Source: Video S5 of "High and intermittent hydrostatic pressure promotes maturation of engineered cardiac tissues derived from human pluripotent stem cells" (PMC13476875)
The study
The authors mix cardiovascular cells derived from human induced pluripotent stem cells with collagen I and Matrigel to make engineered cardiac tissues (ECTs), apply intermittent hydrostatic pressure in a sealed chamber ("pressure training", or MCTR; final protocol 50 kPa, 1 h/day for 3 days after 2 weeks of culture), and test how tissue properties respond and what endothelial cells contribute.

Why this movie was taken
It belongs to the comparison of tissues with and without endothelial cells. These ECTs are ECT(-Endo): cardiomyocytes plus mural cells, no endothelial cells. They are loaded with the calcium dye Calbryte 520 AM (green, brighter when intracellular calcium rises) and filmed by fluorescence microscopy with a FITC filter. The opening frame is labelled "Control (-Endo)", meaning no pressure training. The caption also names MCTR, so a pressure-trained tissue probably follows; the last frame has no label. Whether beating is spontaneous or paced is not stated for this movie. Frame interval and scale are not given.

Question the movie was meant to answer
How does the calcium signal behave over time in ECTs lacking endothelial cells, and does it differ between control and pressure-trained tissue?

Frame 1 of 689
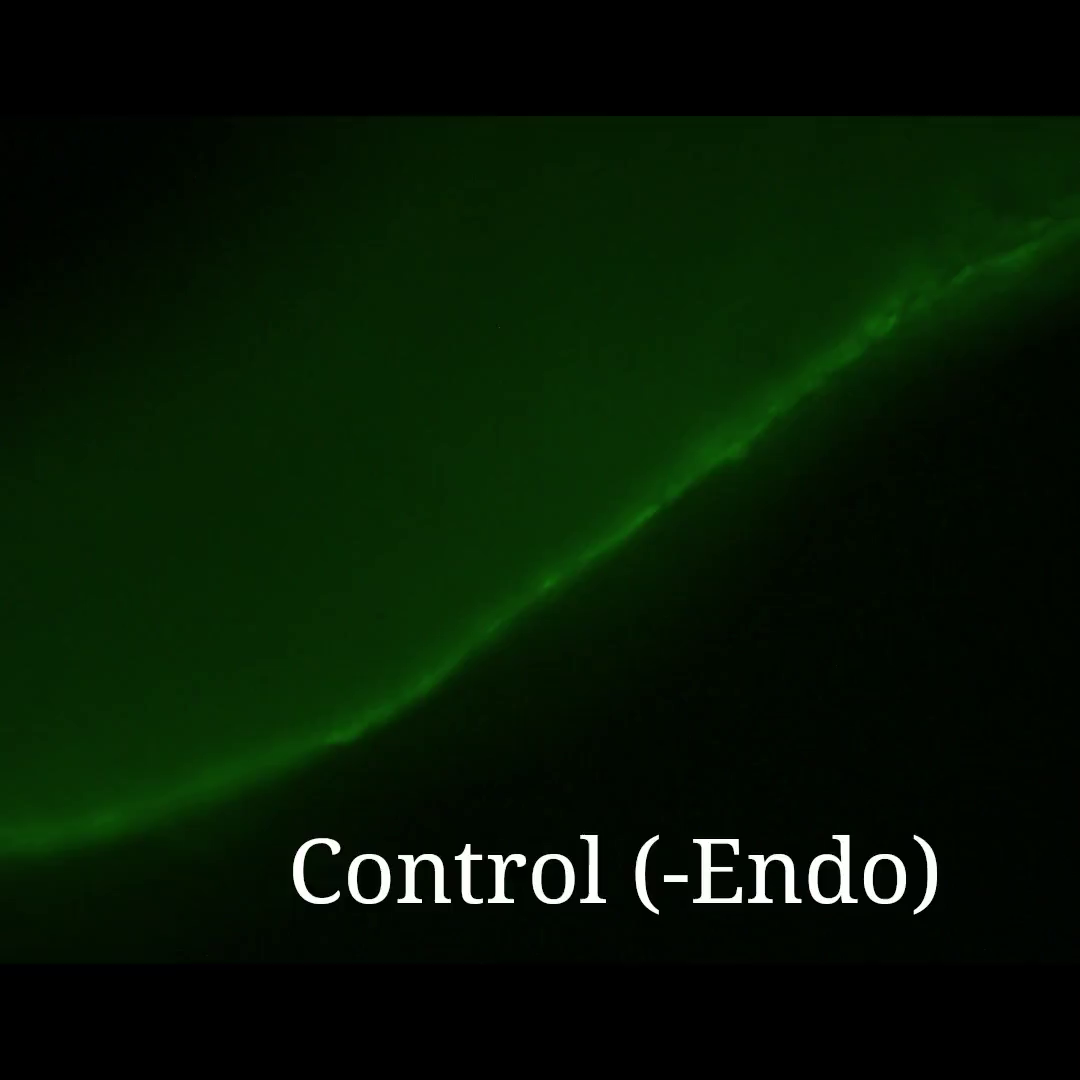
This engineered heart tissue couples two cell types in a collagen I and Matrigel gel: cardiomyocytes, which beat, and mural cells, which support and help remodel the matrix. It has no endothelial cells and has had no pressure training, so it is the baseline for asking whether pressure alters calcium handling without endothelial signals. In cardiomyocytes generally, an action potential opens L-type calcium channels, the entering calcium triggers release from the sarcoplasmic reticulum through ryanodine receptors, and myofilaments contract; SERCA and the sodium-calcium exchanger then clear the calcium. In human iPSC-derived cardiomyocytes, blocking L-type channels or SERCA abolishes the transients (PMC3069979). Gap junctions spread excitation from cell to cell, so a well-coupled tissue should brighten almost as one with each beat.

Here the tissue gives a diffuse Calbryte signal through its body, with a brighter margin where a few elongated cells or cell clusters can be made out. One frame cannot place the tissue in its beat cycle: this could be rest, or calcium on its way up or down, because Calbryte intensity also depends on loading. The bright margin probably reflects cells packed along the gel surface, better dye access and sharper focus there, rather than higher calcium. Whether the tissue beats, how regularly, and whether all of it takes part need later frames.

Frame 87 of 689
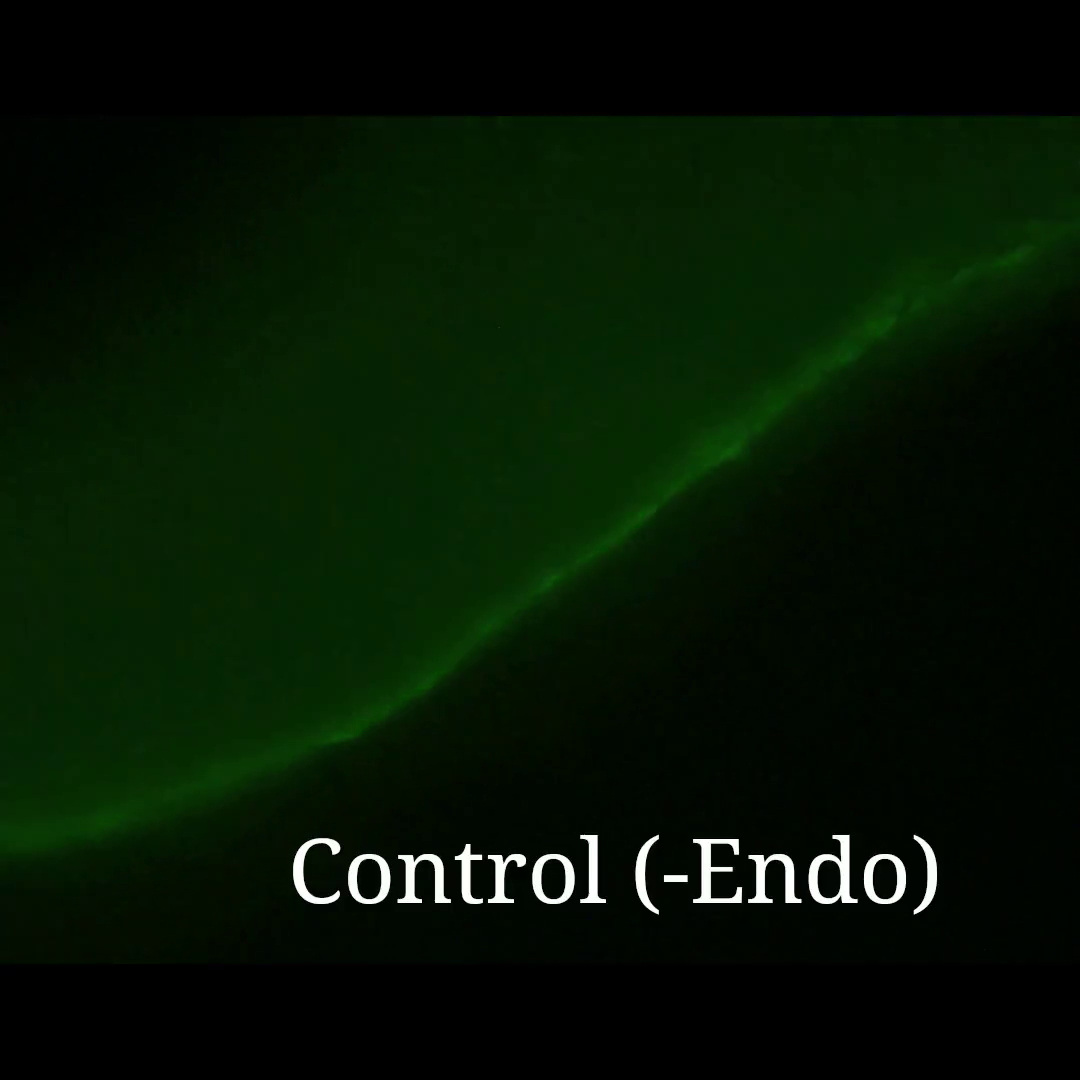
The untreated cardiomyocytes are cycling calcium together and regularly, so this tissue is excitable and probably electrically coupled without endothelial cells. Calbryte falls from an intermediate opening level to a low by frame 11, so the film opened during the decay of an earlier transient. Three more transients follow, rising at frames 21, 47 and 71, with lows between them near 37 to 45 and 61, and calcium is low again now. The intervals of 26 and 24 frames suggest a beat about every 25 frames.

The tissue body and margin brighten and dim together while the edge stays almost in place, which argues for calcium release and clearance rather than movement through focus. Gap junctions between cardiomyocytes probably carry the excitation; mural cells may carry dye but are unlikely to drive such swings. The present low fits diastole, with SERCA and the sodium-calcium exchanger having returned calcium toward rest. Whether the beats are spontaneous or paced cannot be told, and no travelling wavefront is evident.

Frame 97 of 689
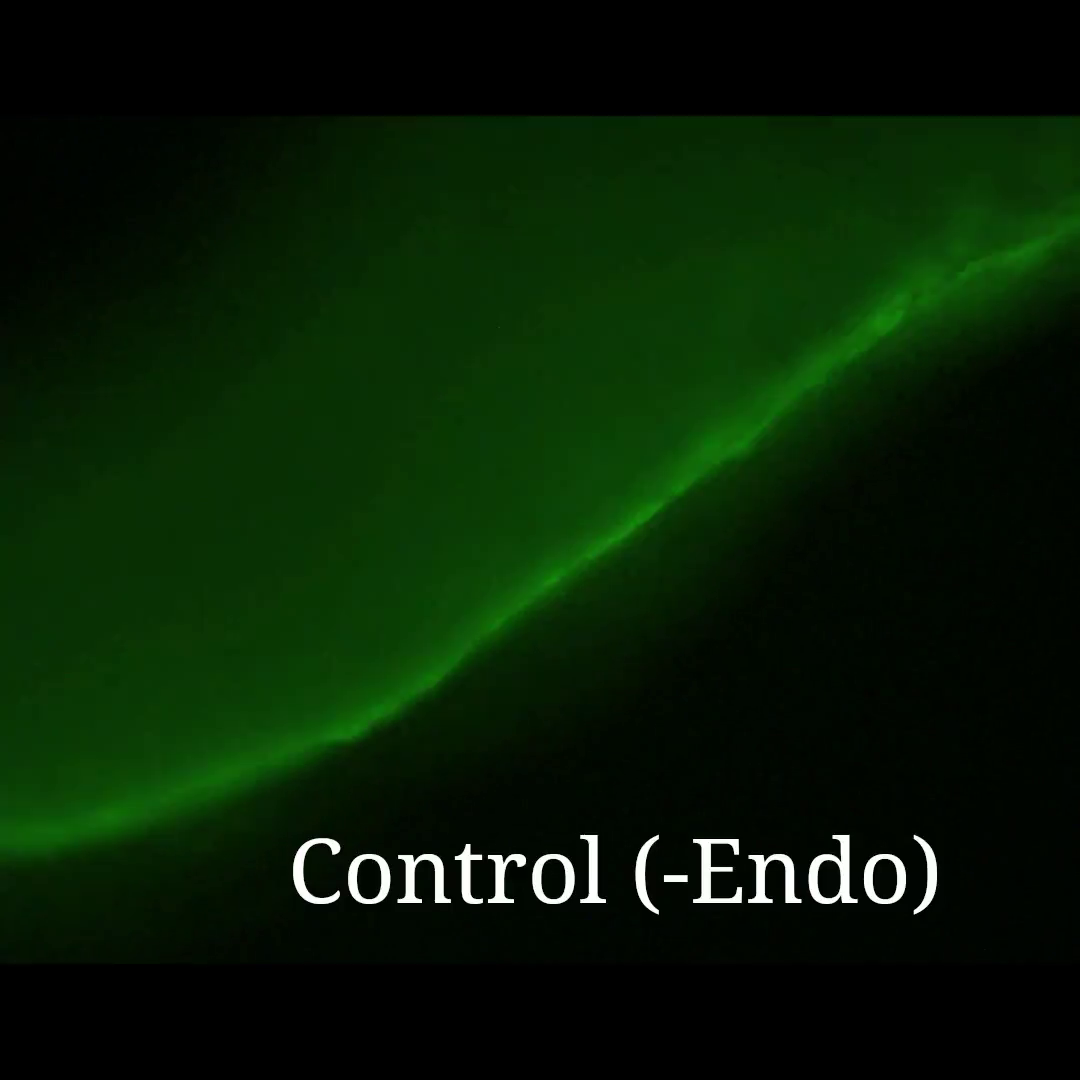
The cardiomyocytes begin a fourth calcium transient since the film opened, leaving the low at frames 87 to 89 for a new release phase. Calbryte reaches roughly half height at frame 91, holds there to 95, and is high at 97, in both the tissue body and the margin. The recording shows a new image only about every 4 to 6 frames, so the rise spans just two images and its true speed is not resolved. Calcium entry through L-type channels and ryanodine receptor release are probably outpacing SERCA and the exchanger, but whether this is the peak cannot yet be told.

The rise keeps the spacing of about 25 frames set by the earlier beats, which fits a regular rhythm, though pacing and intrinsic automaticity would look alike. At half height, most of the tissue has brightened by a similar fraction and no clear wavefront crosses it, consistent with good coupling or with conduction too fast for this sampling. The features along the margin shift only slightly, perhaps as contraction begins; such a small movement cannot explain brightening across the whole tissue.

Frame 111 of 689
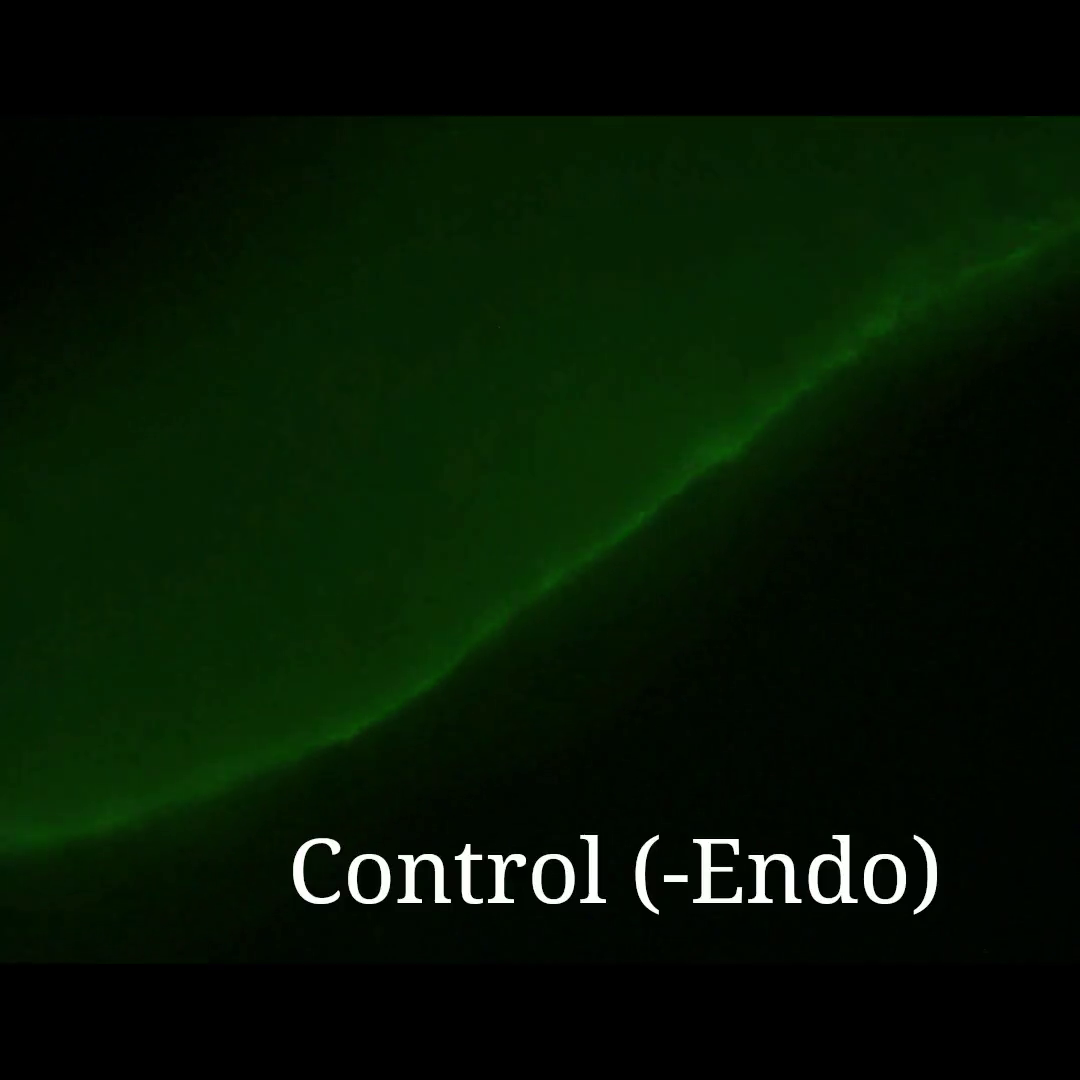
The cardiomyocytes complete this fourth transient and return to diastole. Calbryte peaks at frames 97 to 99, has lost about half its rise by 101 to 105, and is near its low by 107 to 111. Body and margin dim together, as expected if SERCA pumps calcium back into the sarcoplasmic reticulum and the exchanger extrudes the rest across a coupled tissue. Most of the decline takes about 8 to 10 frames, seen as only two image steps. High-affinity calcium dyes can also lengthen the apparent transient (PMC6078349), so this is not a direct measure of clearance. Features along the margin shift slightly as calcium falls, probably mechanical relaxation.

The low at 87 is followed by another about 24 frames later, in keeping with a steady beat of about 25 frames.

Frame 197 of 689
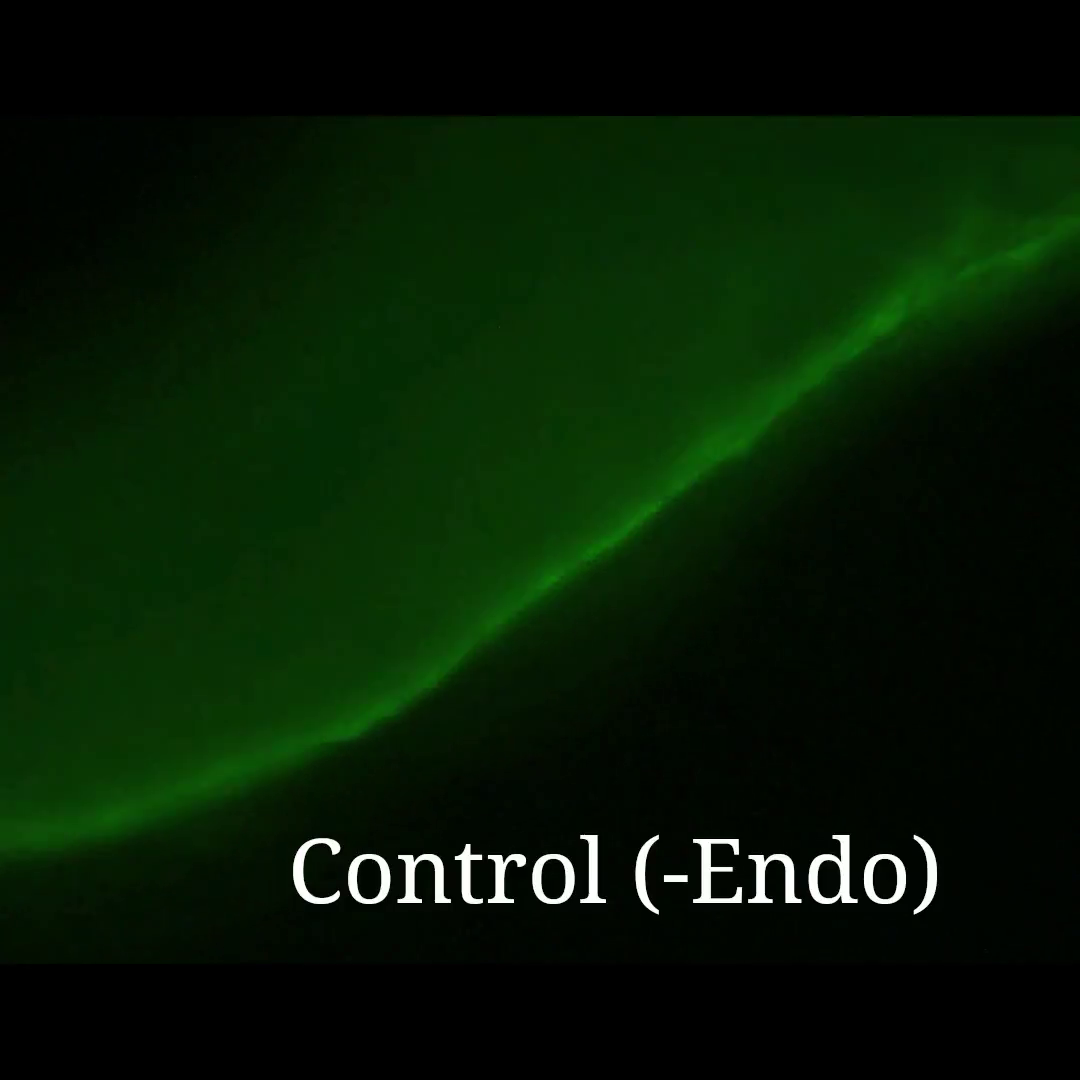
The cardiomyocytes keep cycling calcium between release and diastole across the whole visible tissue, at an unchanged rhythm. Four more transients rise at frames 121, 145, 171 and 195, each 24 to 26 frames after the last, with lows near 111, 135 to 143, 161 to 169 and 185 to 193. The lows reach about the same level, so SERCA and the exchanger appear to restore resting calcium before each new release, with no obvious build-up between beats. Body and margin still change together, which supports electrical coupling without endothelial cells.

At 197 calcium has just risen again. The margin is smoother and slightly displaced, probably contraction accompanying the calcium rise. Spacing this even fits either pacing or a stable intrinsic pacemaker, and neither can be excluded.

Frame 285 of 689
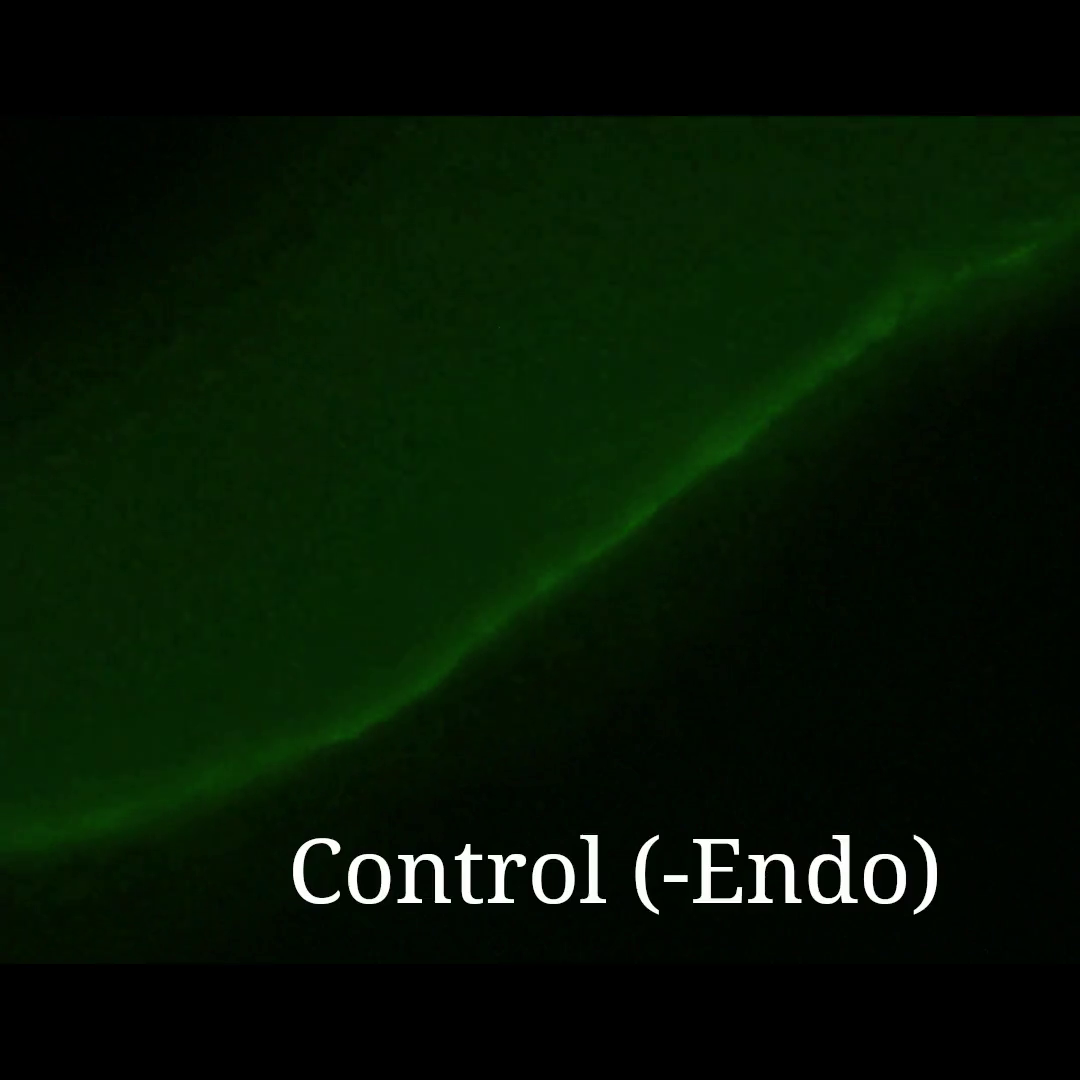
The cardiomyocytes keep up repeated, tissue-wide calcium release and clearance. Three more transients rise at frames 219, 245 and 265, with calcium back at its low at 211 to 217, 235 to 243 and again now at 285. The low between the last two beats, near 257 to 263, is shallower in the tissue body than at the margin, and the next rise comes after only 20 frames rather than 24 to 26. With a new image only every 4 to 6 frames, one slightly early beat is within the sampling error, so it does not show an uneven rhythm.

Peaks and lows stay broadly similar across the beats, giving no sign of calcium overload or failing release. Body and margin still rise and fall together, as expected of coupled cardiomyocytes. Steady beating fits either pacing or a stable intrinsic pacemaker.

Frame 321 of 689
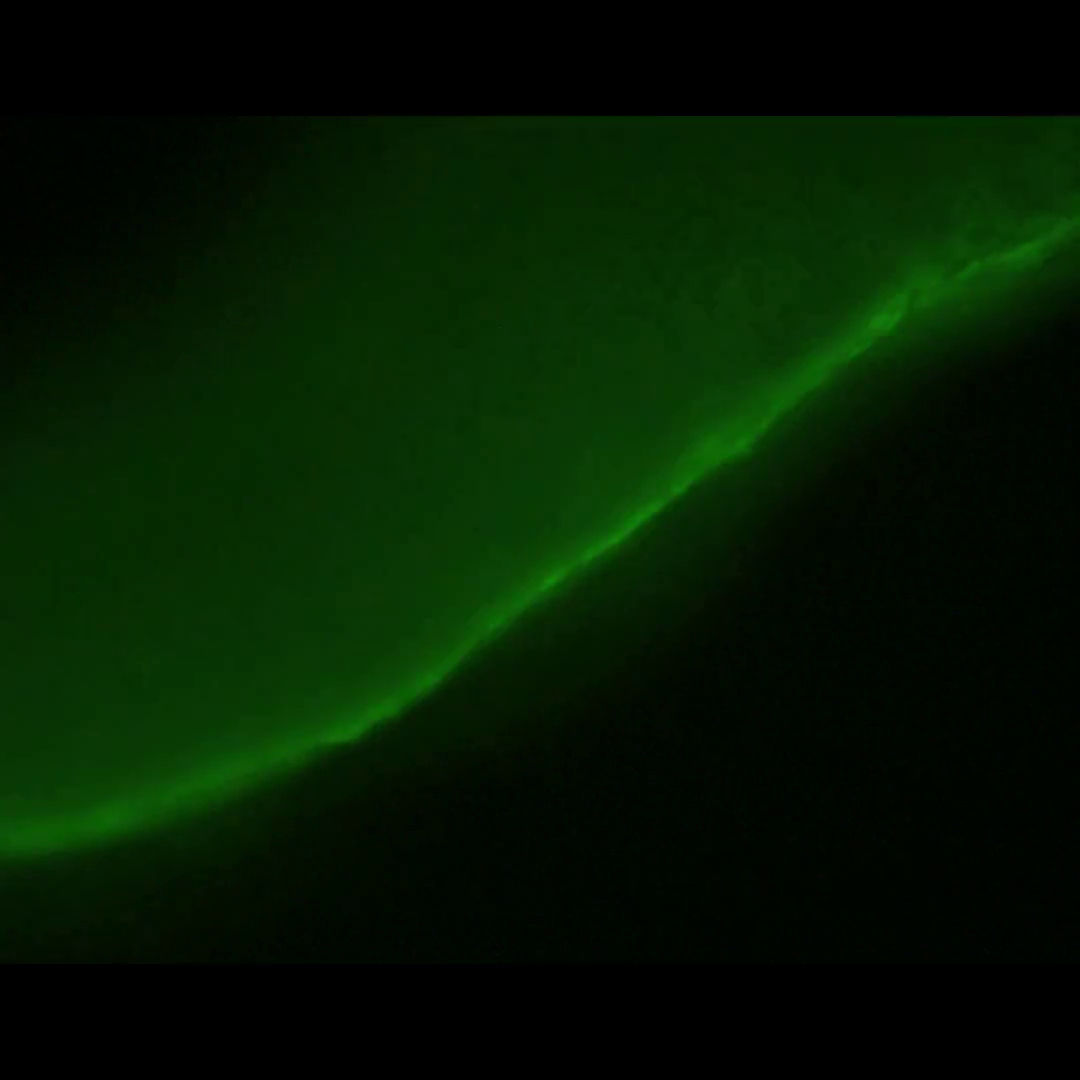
The cardiomyocytes complete one full calcium cycle and enter the peak phase of the next. Calbryte jumps from its low at 285 to 287 to most of its height by 289, peaks at 295 to 297, falls halfway by 299 to 303, and stays low from 305 to 313 before rising again at 315. Successive rises are 26 frames apart and successive lows about 24, so the beat period holds.

Calcium rises mainly between one recorded image and the next, and takes two image steps, about 8 frames, to fall. That mild asymmetry fits near-synchronous ryanodine receptor release across the tissue, followed by slower clearance through SERCA and the exchanger, although neither speed is well resolved and dye binding may stretch the decay. The cells then rest for about 8 to 10 frames before the next release. Body and margin again rise and fall together, with no consistent wavefront.

The control label is gone at 321, but the same margin contour shows that this is still the untreated tissue.

